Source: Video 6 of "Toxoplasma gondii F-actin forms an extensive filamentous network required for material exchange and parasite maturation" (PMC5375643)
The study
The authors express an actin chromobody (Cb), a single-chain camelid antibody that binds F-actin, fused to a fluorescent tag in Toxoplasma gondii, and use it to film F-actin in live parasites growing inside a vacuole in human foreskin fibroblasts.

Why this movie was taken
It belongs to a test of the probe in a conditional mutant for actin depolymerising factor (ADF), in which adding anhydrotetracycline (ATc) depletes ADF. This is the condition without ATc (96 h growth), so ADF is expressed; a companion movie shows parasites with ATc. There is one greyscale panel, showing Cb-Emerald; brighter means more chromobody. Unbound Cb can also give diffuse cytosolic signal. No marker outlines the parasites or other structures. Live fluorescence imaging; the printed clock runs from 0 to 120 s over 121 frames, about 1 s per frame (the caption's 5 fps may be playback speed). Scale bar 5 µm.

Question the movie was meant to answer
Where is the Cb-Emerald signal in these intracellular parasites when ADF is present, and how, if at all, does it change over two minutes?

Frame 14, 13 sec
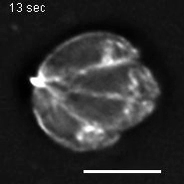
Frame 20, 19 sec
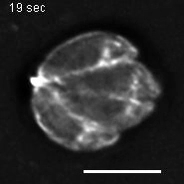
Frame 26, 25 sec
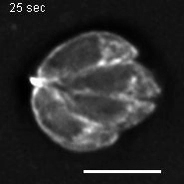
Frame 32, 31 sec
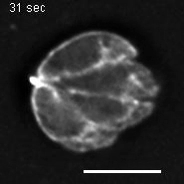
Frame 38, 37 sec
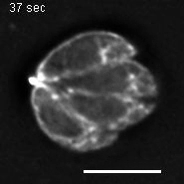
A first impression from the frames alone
Paired foci about 1 µm apart flank the basal end of one parasite and return at the same places: possible optical section through a basal-pole actin ring. Frames: an upper spot at the base of the uppermost border and a lower spot on the hub's lower arm lie on either side of the upper central parasite's narrow basal end. They appear as a hook plus a focus at about 13-25 s, partly again at 48-54 s, and as two clear compact foci at 92-108 s. Separation is roughly 1 µm by eye each time. At about 100-107 s the lower one weakens while the upper one strengthens. The notes treat these as unrelated hub arms. Established: Toxoplasma parasites have a ring-like basal complex, and actin and myosin act in basal constriction. Inference: a ring cut by the focal plane gives two spots, so the pair could be actin at this parasite's basal pole or neck, distinct from the residual body. Two independent border bundles at a three-cell junction are the main alternative.

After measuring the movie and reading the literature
Two recurring actin spots beside one parasite's base
In one parasite in one movie, two actin spots about one micrometre apart flank the narrow rear end and are both present in 79 of 121 frames, but they come, go and change brightness independently, and one focal plane cannot show whether they are actin strands or a cut-through ring.

What would decide this, a z-stack with a basal complex or membrane marker, does not exist for this movie. Everything below concerns one pair of spots at one parasite's base in one vacuole.

At the rear of an intracellular Toxoplasma rosette, parasites taper onto a bright F-actin hub, the presumed residual body. The first reader saw two chromobody spots flanking one parasite's base and proposed a basal actin ring seen in section.

The spots are real. They stand out in the average of all frames. After drift correction the upper is within 0.2 µm of one site in 107 of 121 frames and the lower in 81; only the upper exceeds other non-hub sites. With a slightly wider limit both are present in 79 of 121 frames, against 78 expected if they came and went independently. They are about 1.0 µm apart in the three named periods, but 1.23 µm in frames 27-48 and 0.78-1.75 µm overall, since the lower peak shifts along its arm. The late exchange of brightness is measured too.

The ring is not shown. Brightness covaries no more than between arbitrary persistent sites (r = 0.09, 53rd percentile). In some frames each spot joins a different border or filament. The empty gap in frames 1-26 speaks only weakly against a uniform ring: simulated rings usually leave more light, but a thin focal depth or larger ring would not, and most later gap values fit one. A patchy ring remains possible.

Evidence against my own reading: the spacing returns to about 1 µm, an unplanned lag correlation reaches 0.45, and the spots do not follow the brightness of the arms they should belong to (-0.26, 0.21, -0.28). The bright route through the hub would arise in either case.

No clear pair appears in five other movies, but only Video 5 is a fair test; it has weak sites 0.7 µm apart in 27% and 14% of frames.

The source paper reports F-actin entering posterior poles and residual-body rings; Fig. 6D, the still of this movie, marks only cytosolic filaments. Later work describes bundles converging on the residual body and actin-dependent basal constriction. What is left as new is this pair's spacing and independence.

I favour two separate actin accumulations at a fixed parasite junction, about 65%, with a basal ring or cup at 12%. Cause and ownership are untested.

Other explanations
(1) Optical section of an actin ring or cup at this parasite's basal pole: about 12%, lowered because counts speak against it. FOR: recurring spacing; foci flank the tapering base; a hook partly bridges the gap in 93-104; basal complex rings and actin-dependent constriction are established. AGAINST: no covariance, chance co-occurrence, 0 of 1 fair comparison movies, cytosol-level gap in frames 1-26. Simulated uniform upright ring, 1.0-1.1 µm: centre/peak 0.10-0.39 for axial sigma 0.25-0.35 µm, but 0.03-0.10 at 0.2 µm and 0.02-0.24 for a 1.2 µm ring with sigma 0.2-0.35; so the early gap (-0.01) counts against a ring only weakly, and most later values (0.09-0.28) fit one. Independence does not exclude a patchy ring. The TEM connection of 322±53 nm is the opening, not necessarily the outer cup. (2) Two walls of a hollow residual-body extension: about 10%. FOR: residual-body rings in Videos 8, 9, 12. AGAINST: foci lie outside the hub and adjoin borders. (3) Vesicles or focus changes: about 5%. AGAINST: sites recur through the movie and do not brighten together. No z data exclude it. Remaining 8%: none of these.

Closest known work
Nearest: PMC5375643 (source, opened): same probe, F-actin entering the posterior pole and residual-body rings. Left as new: only the spacing, occupancy and independent fluctuation of one pair. PMC6744512 (opened): F-actin bundles at the posterior pole converging on the residual body, nearest later match to the leading reading; no fixed pair in passages read. PMC5477499 (opened): MyoJ and Centrin2 constrict the basal complex, actin-dependent (cytochalasin D doubles MyoJ ring diameter); connection 322±53 nm; nearest to the ring reading, but no live F-actin ring in passages read. PMC6372287 (opened): FRM3 at basal pole and residual body. PMC6785269 (opened): FIB-SEM basal openings, residual-body F-actin. PMC9181098 (opened): BCC7 ring and MyoC, not F-actin. PMC9613666, PMC8089483 (opened): basal complex composition, actin in constriction. All read as keyword passages.

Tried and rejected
A first detector with small search circles found both foci in 113/121 frames at 1.02±0.13 µm; its windows forced the spacing, so it was replaced. The idea that the dark strip between the foci is empty vacuole space was dropped: it matches nearby cytosol (0.77 versus 0.78, and 0.71 versus 0.77, in frames 1-26). The -10 frame lag (r 0.45) would favour a link between foci, but was unplanned and one of nine lags. Gap bridging in 56-104 does not separate ring, hook and haze. Video 5 and 7 detector thresholds differed from the main movie, so occupancies are not strictly comparable; in Video 5 it also returned the arrow and scale-bar corners as fixed points (97%, 100%), a positive control for fixed points only.

